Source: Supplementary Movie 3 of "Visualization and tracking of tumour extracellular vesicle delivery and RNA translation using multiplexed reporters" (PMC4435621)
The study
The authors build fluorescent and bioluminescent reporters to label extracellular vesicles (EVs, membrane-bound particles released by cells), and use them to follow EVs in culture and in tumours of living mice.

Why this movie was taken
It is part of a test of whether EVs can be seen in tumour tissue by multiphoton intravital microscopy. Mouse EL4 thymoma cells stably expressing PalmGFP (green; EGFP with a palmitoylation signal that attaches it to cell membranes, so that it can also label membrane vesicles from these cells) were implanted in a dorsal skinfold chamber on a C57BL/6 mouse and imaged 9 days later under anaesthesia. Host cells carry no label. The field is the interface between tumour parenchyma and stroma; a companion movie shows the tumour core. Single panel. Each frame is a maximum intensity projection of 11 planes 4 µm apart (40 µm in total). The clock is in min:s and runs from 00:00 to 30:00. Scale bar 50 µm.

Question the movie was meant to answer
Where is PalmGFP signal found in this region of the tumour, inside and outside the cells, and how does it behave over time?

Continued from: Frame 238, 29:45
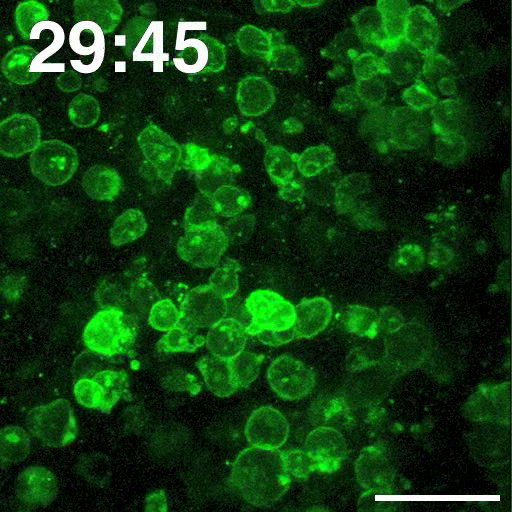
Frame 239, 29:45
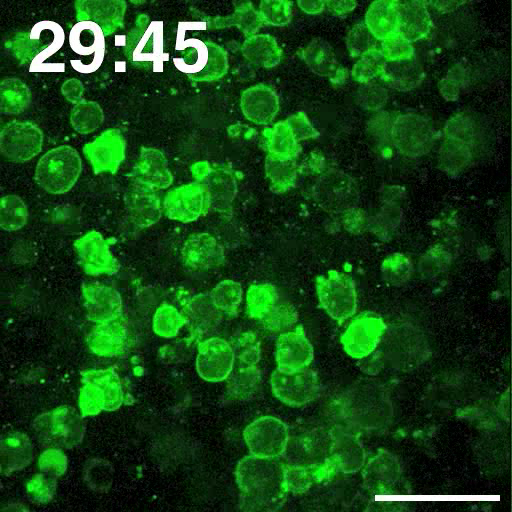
The tumour did not make this change: the clock still reads 29:45, yet dozens of EL4 cells have changed shape and position at once, far beyond their usual jumps of a few micrometres per step. Nearly every outline fits the opening image, with rounded PalmGFP bodies against the blebbed cell, the column stacked and a spiky cell resting on a round neighbour. It isn't an exact replay: several cells are dimmer or lack rims, and extra patches lie where bright cells sat in the previous image. It is therefore probably the opening stack with planes missing and a trace of later ones mixed in, and I read no migration, blebbing or release into it.

If so, it allows a start-to-end comparison. Over about 30 minutes, the active cells rearranged extensively and the column's cells spread apart. The round cell with the internal spot ended about 3.5 µm away, a shift shared by other stationary cells and so mostly tissue drift; the bodies near the column and the outlying cluster moved no more than that. Such persistence amid moving cells supports retention by matrix or unseen host cells, but doesn't identify these bodies as EVs.

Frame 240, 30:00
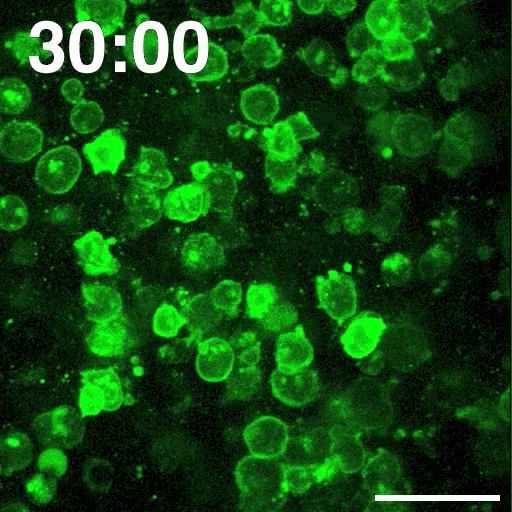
The EL4 cells show no change here: every outline, including those of the spiky cells and the bright overlapping pair with its nested PalmGFP arcs, matches the previous image, as do the puncta between cells. Elsewhere in the movie, at least some active cells reshaped within 15 s, so a whole tumour edge pausing at once is unlikely. This strengthens my reading that a single image, built mostly from the opening stack, is being held under the final clock readings. It shows neither arrest of motility nor new evidence of vesicle stability.

The last informative view therefore remains the earlier one at 29:45. Over the movie, PalmGFP marked the plasma membrane and internal spots of moving tumour cells, along with extracellular puncta and larger bodies. Most of these stayed put, probably held by matrix or unseen host cells, but small groups of puncta repeatedly travelled tens of micrometres together, probably carried by unlabelled motile cells. One hollow 4 µm body appeared to part from a tumour cell; small-vesicle release was not resolved, and this movie alone can't say which bodies are EVs.

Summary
EL4 thymoma cells at the tumour edge stayed as a loose population while many reshaped strongly. PalmGFP outlined their plasma membranes and compact internal spots, probably Golgi or recycling endosomes. Active cells spread, tapered, rounded and re-extended, often within 15 s, as expected of amoeboid actomyosin activity. Travel came mostly in bursts of about 4–10 µm, much of it reversed, as in the bright pair (06:30–07:00). Some was lasting: the third bright cell moved about 10 µm one way, then crept about 30 µm the other way between 12:00 and 23:15. Cells overlapped and parted repeatedly, and nested outlines in the column resolved into two cells by 23:15. Many round cells barely moved.

Between cells, most PalmGFP bodies stayed put, but small groups of puncta kept crossing the gaps (before 00:30, 02:45–03:30, 14:30–17:00, 23:30–25:15). One hollow 4 µm body parted from a cell between 08:00 and 10:30.

The final image is not the 30-minute state. It is mostly the opening stack, with planes missing and traces of later ones, so dynamics end at the earlier 29:45 view.

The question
Largely answered for location, partly for behaviour. Inside the tumour cells, PalmGFP marks surface rims and internal spots throughout, moving and deforming with the cells. Outside them, it marks scattered puncta and micrometre-scale bodies. About three quarters of detected puncta have a counterpart within 2 µm in the next image, so most are held. The bodies beside the column keep their places to 29:45, and in the authors' magnified companion movie a body about 2 µm across stays beside one tumour cell throughout. The rest includes groups moving at roughly 15–50 µm/min while staying together, which probably ride in or on unlabelled motile host cells. The outlying cluster adjoins a dim rimmed cell from the start, so it may not be wholly extracellular.

In the authors' matching movie of a tumour expressing soluble GFP, comparable spots are more than tenfold rarer, though display brightness differs; this supports membrane-bound material. Uptake and small-vesicle release were not resolved, and size, 40 µm projection and unseen host cells prevent identifying these structures as EVs.

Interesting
1. Small groups of PalmGFP puncta travel about 40 µm together (14:30–17:00, 23:30–25:15). Carriage by one motile host cell is likely, because separate vesicles would disperse; the motion is well supported, the carrier unseen. The larger pair before 00:30 moved at about 2 µm/s, too fast for crawling, so flow is likelier there. Test with labelled leukocytes, fluorescent dextran, inert beads and faster imaging.

2. A contracting cell raises a hollow 4 µm knob from 08:00. It shows a neck at 09:15, is separated by a dark gap by 10:30, and a matching ring lies near that place to 29:45, obscured by other cells for a few minutes. A pinched-off bleb seems likely, with moderate confidence because a thin tether or depth could deceive. Nearby loops from 20:15 are more probably blebs or ruffles on a cell. Test by viewing individual planes, with an annexin V or death reporter, and by correlative electron microscopy.

3. Rapidly reshaping cells coexist with round, nearly stationary ones for about 29 minutes. They could differ in confinement, adhesion or cell state. The contrast is well supported, its cause unknown. Test with an F-actin or myosin reporter, matrix imaging, and ROCK or Arp2/3 inhibition.

